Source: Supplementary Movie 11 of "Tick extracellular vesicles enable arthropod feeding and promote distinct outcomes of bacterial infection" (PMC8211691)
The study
The authors collect extracellular vesicles (small membrane-bound particles released by cells) from tick cell lines, salivary glands and saliva, characterise them, and test what they do in mouse skin and during bacterial infection.

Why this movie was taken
It is one of a set of nanoparticle tracking recordings comparing vesicles from uninfected, infected or bacteria-stimulated cells. Here the vesicles come from Ixodes scapularis ISE6 cells infected with the intracellular bacterium Anaplasma phagocytophilum (methods: 50 bacteria per cell, 18 h at 34 °C, vesicle-depleted medium). They were purified by serial centrifugation, 0.22 µm filtration and ultracentrifugation, then resuspended in PBS. No cells are filmed. The view is a single greyscale panel from a NanoSight instrument; particles in liquid appear as bright spots of scattered light on a dark background, and software tracks their motion to estimate size and concentration. No fluorescent marker is described. No clock or scale bar is shown; frame interval and scale are not given.

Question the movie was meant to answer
What are the number and size distribution of particles recovered from tick cells infected with this bacterium, for comparison with the other conditions?

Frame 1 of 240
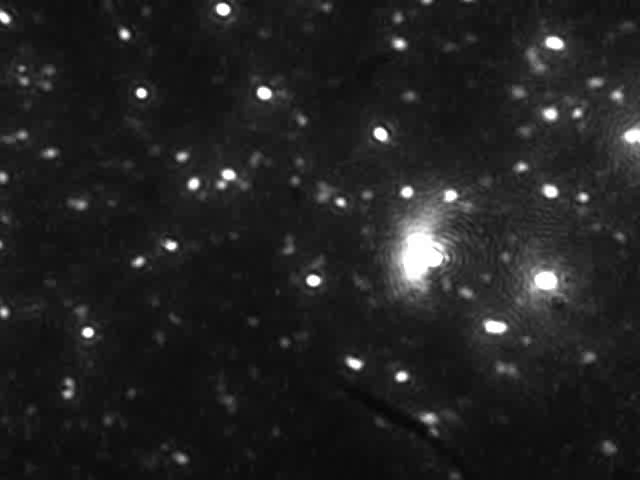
The particles suspended here are probably mostly extracellular vesicles that infected tick cells had released before purification. In animal cells generally, such vesicles form when multivesicular endosomes fuse with the plasma membrane (exosomes) or when the surface buds outward (microvesicles), and they carry proteins and RNA to other cells. Tick saliva delivers them into the bite site. Anaplasma lives inside a membrane-bound vacuole and draws on host membrane traffic, so infection could plausibly change how many vesicles a cell exports, or of what size; the recording probes this by counting particles and tracking their thermal motion, since smaller ones diffuse faster.

The sample is now a dispersed, mixed population: dozens of separate scatterers, from faint to intense, lie in PBS with no cells present. Scattering rises very steeply with size, so this brightness range suggests varied sizes, although depth of focus contributes and spot width is not vesicle diameter. The saturated, haloed source is probably an aggregate formed during or after pelleting, or residual debris, because filtration at 0.22 µm should have removed most larger material and whole bacteria. Close pairs may be clustered vesicles or chance overlaps. Scatter alone cannot distinguish vesicles from protein aggregates or bacterial fragments, and one frame cannot yet show diffusion.

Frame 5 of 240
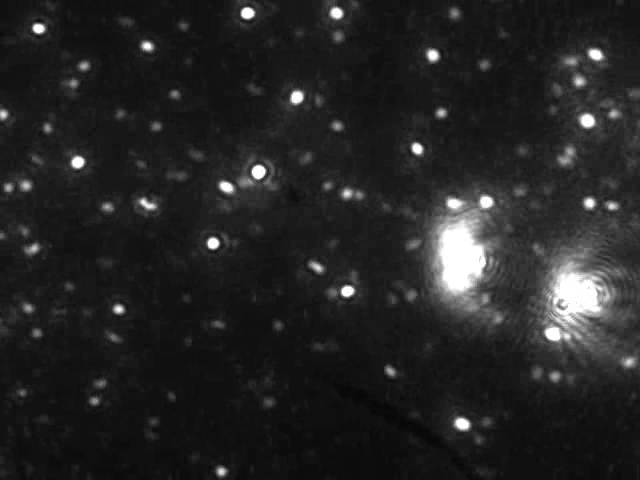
The vesicle suspension is now being carried along by bulk flow, with each particle's own thermal jitter riding on top. Nearly all the particles, bright and faint, shift the same way over these frames, while the fixed dark streak stays put, so the liquid is moving rather than the camera. Vesicles have no motor; the flow is probably residual from loading, a syringe pump or convection. Only the motion left after subtracting this shared drift reports diffusion, and hence size.

That residual motion is visible: the two particles beside the large scatterer draw closer, then hold roughly the same spacing. Independent diffusers would do this, but five frames cannot exclude a loose attachment.

A second large scatterer, compact at first, flares into a saturated, haloed source as it drifts. Growth this fast is unlikely; probably an irregular aggregate is turning or entering stronger illumination. This weakens my earlier use of brightness as a guide to size. Particles near both glares may be missed in the count.

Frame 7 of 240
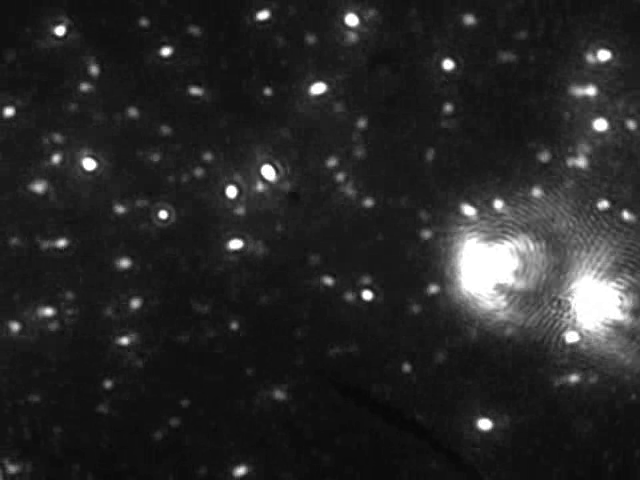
The vesicle suspension is still being carried along by flow, but the particles' steps now differ enough for thermal motion to show through. Most advance the same way, yet near neighbours travel clearly different distances and one bright particle veers sideways. That spread is expected from independent collisions with water molecules, although flow that varies with depth could add to it; two steps per particle are too few to estimate size.

Particles also move in depth. One bright particle left of the large scatterers fades to a faint spot, probably drifting out of the focal or illuminated layer rather than breaking up. Tracks lost this way are short, which makes sizing less certain.

The two large scatterers behave differently. The one that was bright from the start contracts by about a third, then broadens beyond its former extent within one frame, while the newly bright one keeps spreading. Reversal in one but not the other supports separate, tumbling irregular aggregates over growth or a general change in lighting, though overlapping glare contributes. The pair beside the first keeps nearly the same spacing while its orientation wavers, so neither attachment nor independence is established.

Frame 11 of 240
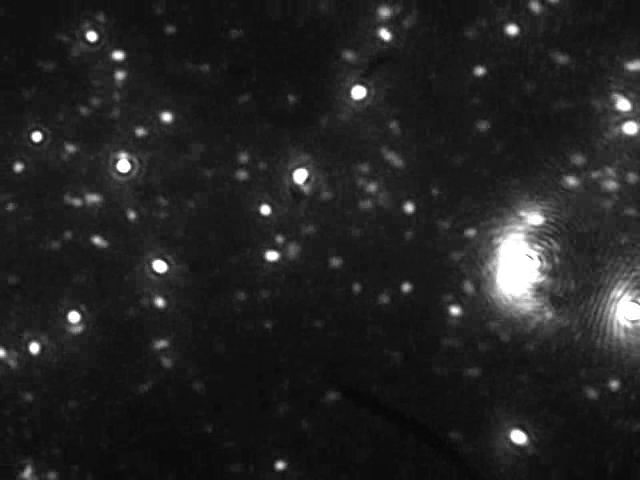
The vesicle suspension keeps moving with the liquid, and thermal motion is now clearest across the flow. Over four steps, most particles and both large scatterers advance by similar amounts, yet neighbours part sideways in opposite senses, a few slightly against the common sideways trend. A smooth flow would not readily scatter neighbours like this, so collisions with water probably dominate that component, the one that carries size information.

Exchange in depth runs both ways: a ringed particle fades out, while a dim one below it brightens steadily as it drifts. That supports movement through the focal layer rather than breakup or assembly.

The pair beside the large scatterer closes up and becomes a single elongated spot that stays unresolved for the last three frames. Adhesion is possible, but overlap in depth or one member lost in the glare would look the same; tracking could count it as one particle. The scatterer itself elongates, broadens and narrows again, as a tumbling aggregate would.

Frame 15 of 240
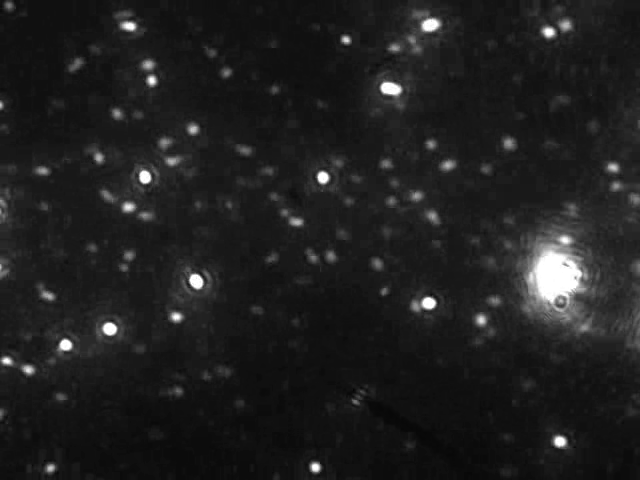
The vesicle suspension still drifts with the flow, and this interval gives a direct test of whether close particles are bound. The bright ringed particle left of centre overlaps a dimmer neighbour, which swings round its flank and pulls clearly away by the end, so the two were separate particles that happened to line up, not a lasting aggregate. The merged spot above the large scatterer does not reopen; it dims and drifts along within the glare, so adhesion there is undecided.

Particles keep crossing the focal layer: two bright ones near the centre fade, while a faint one farther along the flow becomes intense and ringed. Such changes shorten tracks and make a single-frame count depend on depth.

The large scatterer narrows, tilts and broadens again, still consistent with tumbling. The dark ring at its edge barely moves while the suspension passes, so it is probably an optical blemish. A particle breaking into stripes beside the fixed streak is likewise probably diffraction, not rupture.

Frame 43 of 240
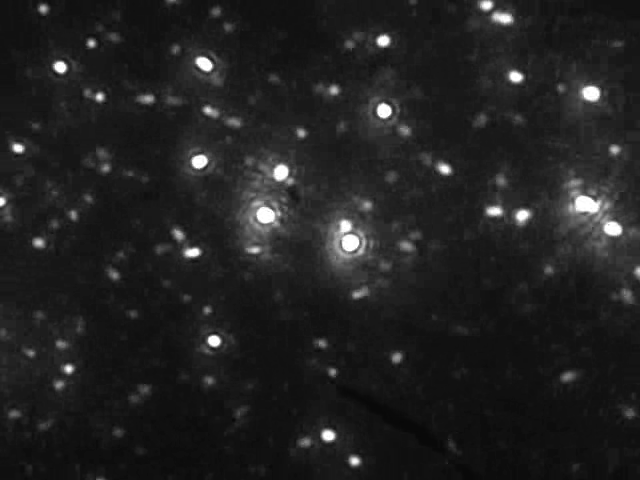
The flow is replacing the sampled vesicles, carrying old particles out downstream while new ones enter upstream. Drift has kept a roughly similar pace, about 8 pixels per frame, favouring a pump or sustained convection over a brief loading transient. It lets the instrument sample more vesicles, but limits how long each can be tracked.

The large saturated scatterer does not leave as it was: within about six frames it falls to an ordinary-looking bright spot, and only then drifts out. No fragments appear, so turning or leaving the strongest light fits better than breakup. The merged spot beside it is lost from view, leaving its possible adhesion unresolved.

The new arrivals include several intense, haloed scatterers. One, compact when first followed, gains a speckled halo as it drifts, probably through focus, illumination or orientation rather than growth. Larger material is therefore not confined to one stray clump, but its link to infection is unknown.

Beside that scatterer, an elongated spot splits into two touching spots that move apart. Two particles probably overlapped, though a weakly held pair coming apart is possible. Near the fixed streak, a compact spot appears about where the striped particle should have drifted, supporting diffraction over rupture.

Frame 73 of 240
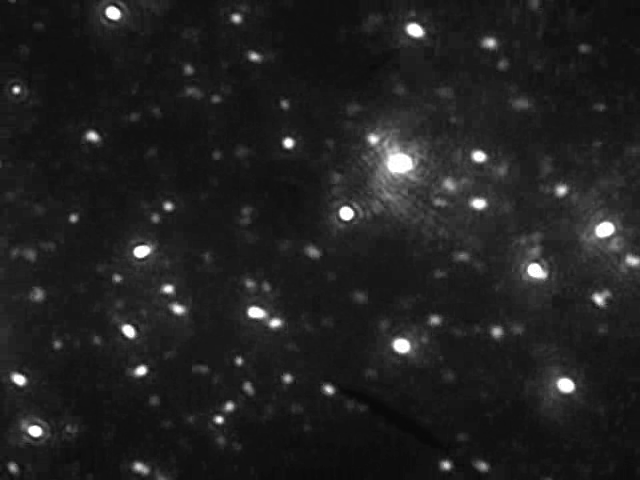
The vesicle suspension keeps flowing at about its former pace, and the new evidence is that even its strongest scatterers are bright only part of the time. The haloed particle at the centre dwindles within about ten frames. Another behind it flares, broadens and narrows, apparently drops to a faint spot, then seems to return as an intense one, though identity across the dim stretch rests on its steady drift. A modest particle upstream becomes saturated within five frames.

Loss and recovery this quick do not fit breakup and reassembly; depth movement, tumbling of irregular aggregates or uneven illumination are likelier. Brightness at one moment therefore poorly separates aggregates from vesicles.

Striped haze appears between neighbouring scatterers and changes with their brightness, probably interference rather than material linking them. Glare and fading can both break tracks, so replacement by flow gains more particles but not necessarily well-sized ones. Any effect of Anaplasma still needs the comparison samples.

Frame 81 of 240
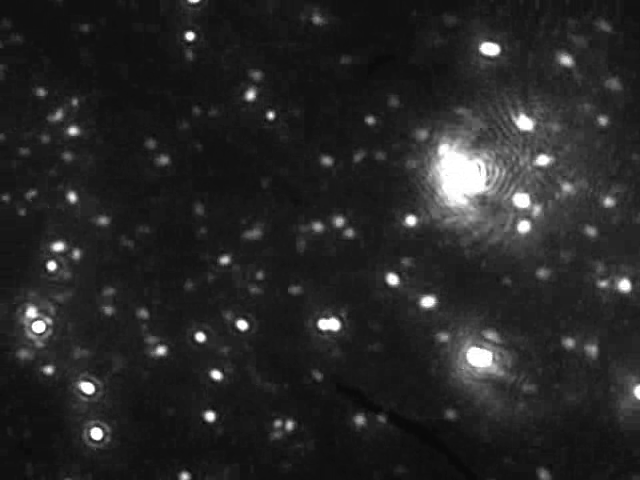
The flowing suspension now shows how unsettled close associations between particles are. Toward the downstream side, a lobed spot, probably including the scatterer that earlier faded and returned, becomes two touching spots, which separate within a few frames; one then dims while the other drifts on. Two overlapping particles are the likeliest reading, though a weakly held pair coming apart is possible. The bright pair near the centre does the reverse: it turns, closes up and now touches. That could be adhesion, but depth overlap and random motion would look the same, and tracking might merge them into one particle.

The large scatterer, the modest upstream particle that had recently become saturated, broadens, narrows and broadens again, with fringes changing around it. This again favours tumbling or uneven illumination over growth. Just upstream of it, a ringed particle dims while two faint ones below it brighten, as expected of movement through the focal layer. Ringed particles continue to arrive upstream, so flow is still renewing the sample.

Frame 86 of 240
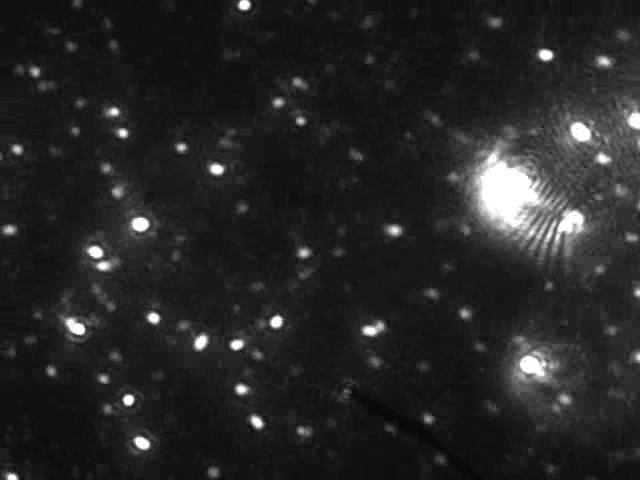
The drifting vesicle suspension still gives no proof that close particles bind. The central pair, last touching, becomes one spot, then shows a bright lobe beside a dimmer one. Two particles overlapping, or one crossing the focal layer, would explain this, so it weakens the case for tight adhesion without excluding a loose contact. Meanwhile, two particles downstream of the large scatterer and a faint third beside them converge into a single blob. Clustering is possible, but overlap in depth within the glare looks the same, and tracking could count them as one.

Three neighbouring particles below the large scatterer dim nearly together, so shared vertical flow or patchy illumination probably adds to individual diffusion in depth. Upstream, a faint particle becomes intense and ringed.

Strong fringes reorganise between the large scatterer and the converging particles as their spacing changes, supporting interference rather than connecting material. Another particle breaks into stripes on reaching the fixed streak, again favouring diffraction over rupture.

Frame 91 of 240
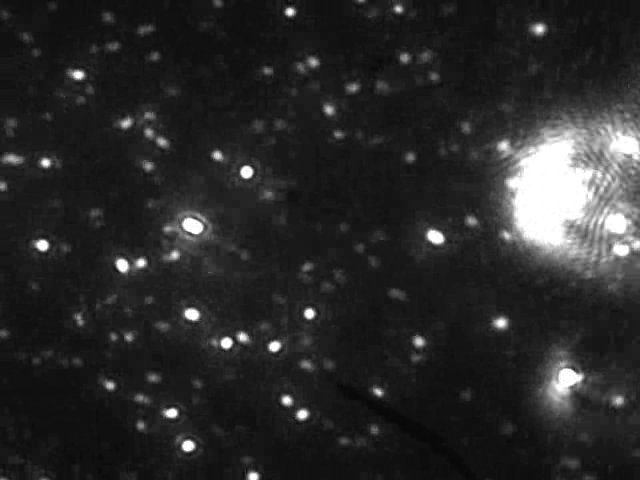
The vesicle suspension now gives direct evidence that the latest apparent cluster was not a lasting one. The blob downstream of the large scatterer shows two touching spots one frame later, which then part clearly and stay apart as both drift on, so chance overlap best explains it, though a very brief loose contact remains possible. The central group also loosens: its bright lobe dims, and the dimmer lobe beside it is no longer resolved with certainty. The faint spot below was already separate while both lobes were present, so it is not evidence of the partner coming away. Repeated separations favour mostly independent particles in PBS, but momentary overlaps can still interrupt tracks or merge counts.

The large scatterer shrinks, narrows to a slanted streak, then flares wider than before within two frames. That again fits a tumbling irregular aggregate or uneven illumination rather than growth, and its glare now hides more neighbours.

The particle striped by the fixed streak is compact again in the next frame, further supporting diffraction over rupture.

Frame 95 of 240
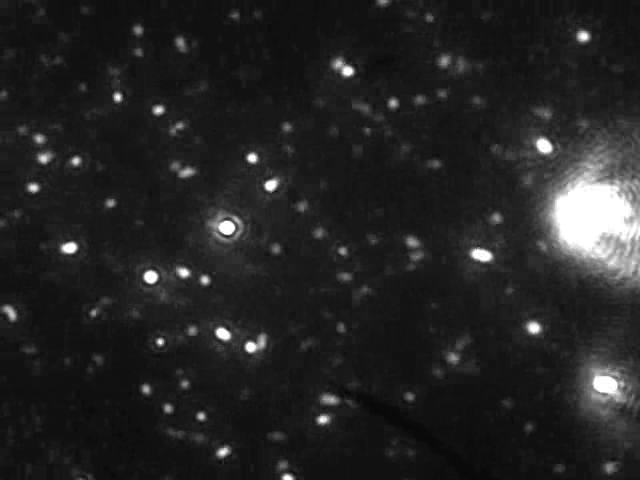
The drifting vesicles now show thermal motion most plainly in a close pair near the start of the fixed streak. The trailing member advances nearly twice as far as its partner over four steps and overtakes it. Faster flow at a different depth could contribute, but the pair turns and stays resolved, so its members are probably not rigidly joined.

Upstream of them, a bright particle and a fainter companion close up, form a continuous bar, then resolve into a compact spot with a dimmer upright one beside it: another brief overlap or a loose contact. A pair farther upstream closes until it touches, which is equally undecided.

Depth exchange continues: two bright particles near the middle fade to faint spots while close neighbours stay bright, favouring individual movement over shared dimming. One beside the large scatterer brightens, though retreating glare may help.

The lower haloed scatterer stretches into two lobes, then shortens without dividing. An irregular aggregate changing orientation is likely, but an overlapping particle could look similar.

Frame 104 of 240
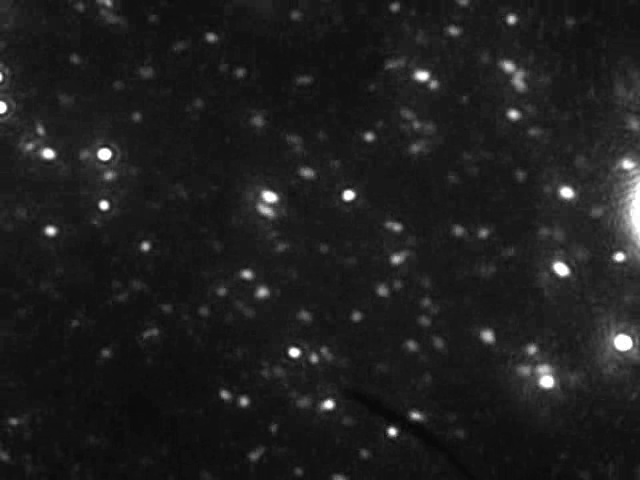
The drifting vesicle suspension now offers its best candidate for a loose association. A touching pair upstream of the centre stays close for nine frames while turning, merging into one upright spot and reopening, and brightening. A weak contact is possible; two particles sharing the same flow could also remain close by chance.

Other groups favour independence. The pair near the fixed streak parts further, and the member that disappears at the streak reappears beyond it, so that gap reflects obscured scatter rather than loss. Farther downstream, a faint group closes into a curved bar, brightens sharply, then resolves into one intense spot among three dimmer ones, probably overlap combined with movement through the focal layer.

The haloed particle left of centre fades over about four frames, again probably through depth or orientation.

Flow carries the lower haloed scatterer out and the largest mostly out. Its retreating glare helps uncover neighbours while ringed particles enter upstream, so detectability changes even without any change in vesicle concentration.

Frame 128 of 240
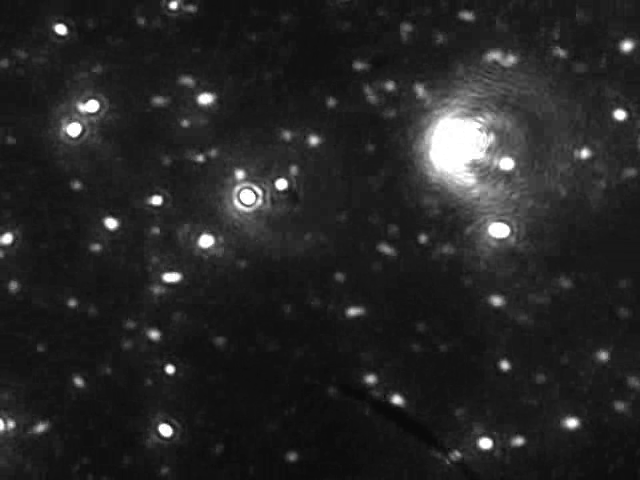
The flowing suspension still holds rare, very strong scatterers that can pass as ordinary particles until they flare. As the old large scatterer leaves, a faint spot right of centre brightens, flares, shrinks to a compact core, then becomes the largest source in view, all within about 16 frames while drifting with its neighbours. That reversal argues against growth; an irregular aggregate tumbling or crossing the focal or illuminated layer is likelier. Another, farther upstream, gains a halo, saturates and then resolves into concentric rings, probably a change of focus.

The touching pair I called the best candidate for loose association comes apart: within about five frames a clear gap opens, the lower member dims, and the upper one becomes an intense, often elongated spot. The dim member briefly draws near again before its neighbour's glare hides it. Chance proximity in shared flow explains this best, though a weak contact that broke is possible. Two other groups also favour independence: the cluster downstream spreads into a row of separate spots before leaving, and a spot beside the ringed scatterer resolves into two that part gradually. Tracking may therefore alternate between merging and separating the same particles.

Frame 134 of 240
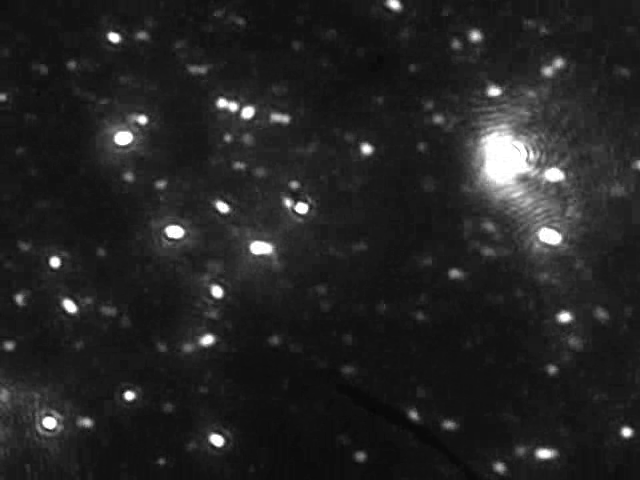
The vesicle suspension keeps drifting at much the same pace, and its dominant scatterer now varies faster than any plausible growth. It shrinks to a ringed core within two frames, re-expands over the next two, shrinks and flares again, all as it moves with its neighbours. Repeated reversal favours an irregular aggregate tumbling through uneven illumination. Its two bright neighbours persist while the fringes between them reorganise, again supporting interference.

Upstream, one intense spot resolves into two that part over four frames, whereas two fainter spots behind them close until they touch. The first outcome favours chance overlap; the second is unresolved. The ringed scatterer near the centre loses its halo, flares, then falls to a modest spot, though a companion merging into its glare makes identity uncertain at the end. One member of the far upstream pair dims abruptly while its partner stays intense, so a uniform change in illumination cannot explain it; individual depth or orientation changes probably do. Another ringed particle enters upstream, continuing renewal of the sample.

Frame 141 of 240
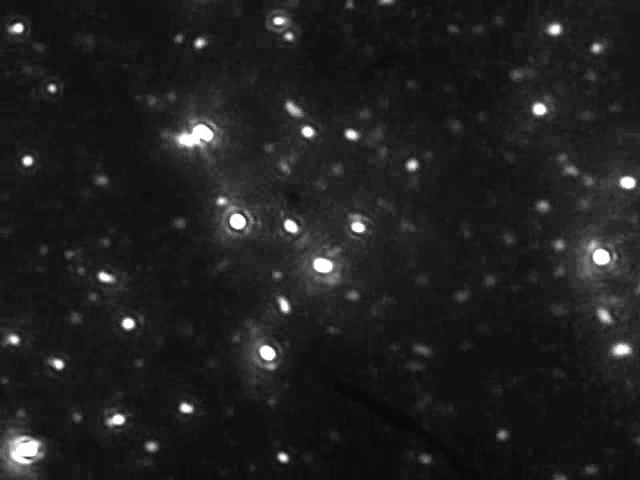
The drifting vesicle suspension still contains scatterers whose signal collapses and recovers far faster than their size could change. The dominant one shrinks from a saturated source to a compact spot in a single frame, regains a modest halo, then apparently falls to a faint spot, while its downstream neighbours stay bright. An irregular aggregate rotating or leaving the lit or focal layer remains the likeliest cause. With its glare reduced, nearby faint particles become more countable.

The central ringed particle and its dim partner behave similarly: they merge, flare, appear as two faint spots close together, then become one intense spot. That sequence does not show binding; overlap plus depth movement is enough. Farther upstream, a bright particle and its companion close into two touching lobes, but which is which becomes uncertain, so contact is undecided.

Flow also brings in another strong scatterer, which flares just after entering. The haze seen there earlier probably came from it, outside the view.

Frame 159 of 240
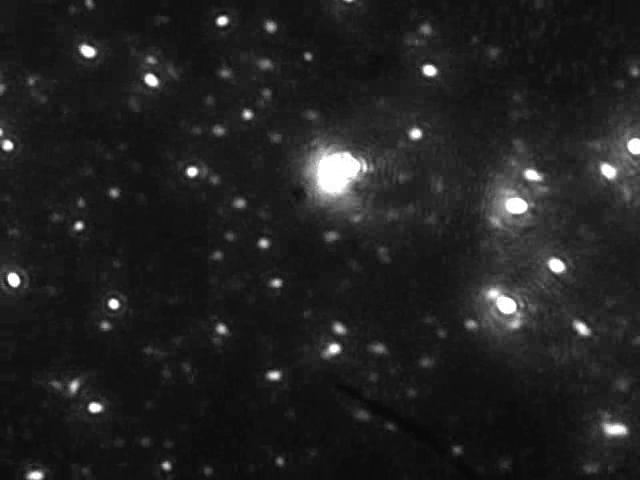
The strongest candidate for lasting contact is now the touching pair from upstream: its two lobes drift together, become one source and stay unresolved. That source flares, contracts to an elongated core, then flares twice more without reopening. One irregular or two-part aggregate tumbling in the illumination would explain both the lobes and the flicker; two particles hidden in shared glare would look similar, so binding is still unproven.

The particle leading it behaves as a separate scatterer. It keeps its steady course while it dims, brightens and apparently fades again, probably through depth or orientation. Farther downstream, a small lobe seems to shift round a persistently bright particle, from below it to its upstream side, which fits either tumbling or a passing neighbour.

The strong scatterer that had just entered drops to a modest spot within three frames. Aggregates thus blend with vesicle-like signals and then mask them, complicating the size distribution without revealing any effect of Anaplasma.

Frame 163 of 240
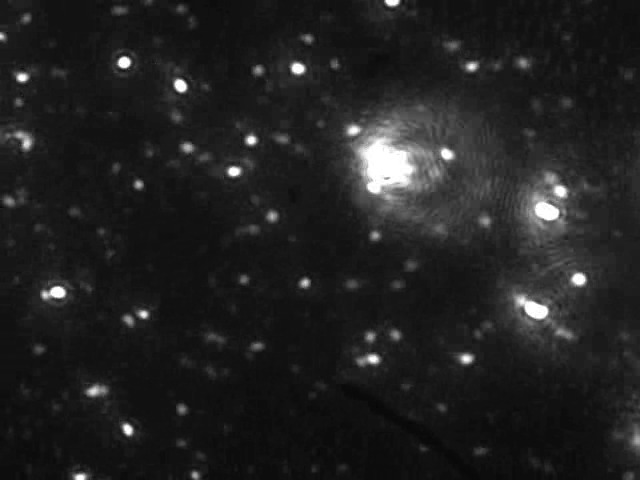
The dominant scatterer keeps drifting without reopening into its two original lobes, so it now looks more like one irregular or joined aggregate than a chance pair. Its smooth saturated core breaks into a speckled one as the halo spreads downstream, which an uneven body turning in the light would produce within a frame or two. A small lobe then emerges at its lower edge and persists for two frames. That may be another part of the aggregate or a separate vesicle in the glare, so binding remains unproven. A faint particle just upstream brightens steadily, probably by moving in depth.

The lobe beside the lower bright particle downstream stays next to it throughout, while that particle's long axis swings between frames. Four frames are too few to tell a loose doublet or irregular aggregate from a neighbour that has not yet diffused away.

Near the fixed streak, by contrast, several particles bunch into a blob and resolve one frame later into separate spots, favouring brief overlap there.

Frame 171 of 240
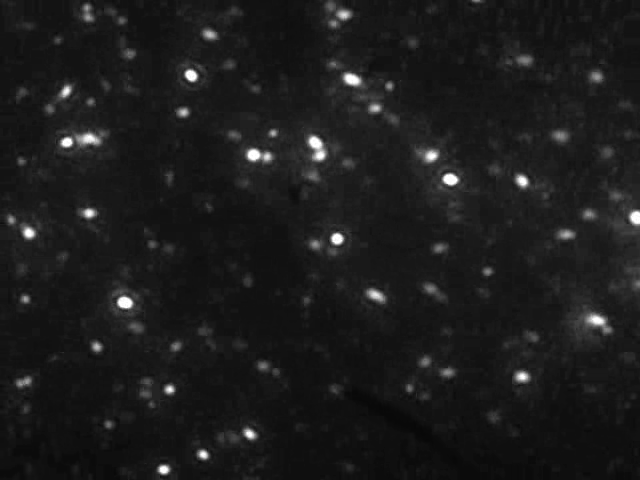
The dominant scatterer loses nearly all its excess signal without visibly shedding fragments. It stays broad and speckled at first, collapses within one step to a ringed core, briefly regains a small halo, and ends looking like an ordinary bright particle. A tumbling aggregate or movement out of the strongest light remains likelier than a change in size. The lobe at its lower edge seems to drift away as a faint spot, so it was probably a separate vesicle hidden in the glare, though this does not settle whether the core itself is joined.

The lower downstream particle and its lobe are not a stable doublet. A gap opens and widens over several frames, then the leading member dims while the trailing one stays bright. Chance overlap or a weak contact coming apart both fit.

The ringed particle far upstream loses its small lobe, becomes two-lobed, then looks single again, so contact there is undecided. With the glare gone, faint neighbours are easier to count, without implying more vesicles.

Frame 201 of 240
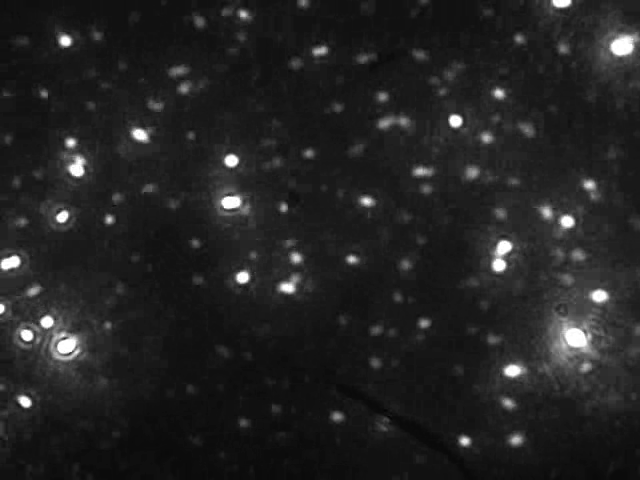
The flowing suspension is now crowded by several strong scatterers at once, yet at least one was an ordinary-looking particle shortly before. Below and right of centre, a faint spot becomes modest, then saturates and gains a broad halo within about ten frames while keeping pace with its neighbours. A probable aggregate turning or entering focus explains this better than growth. Others enter upstream, including one that develops concentric rings, so renewal by flow keeps changing how much of the vesicle population glare hides.

The former dominant scatterer has not broken up: it drifts on, gains a ring, apparently falls to a faint spot within two frames, becomes bright and haloed again and finally dims. Its brighter trailing neighbour keeps nearly the same distance throughout, and the fringes between them come and go with its brightness, as interference would.

Depth exchange also separates neighbours. The ringed particle upstream dims while the faint one just below it brightens and gains a halo; later only one bright spot remains, and it fades near the fixed streak.

A particle crossing the dark ring looks hollow, then compact beyond it, confirming a stationary blemish rather than vesicle structure. Two spots left of it now touch, but tracing them back is uncertain, so binding remains unproven.

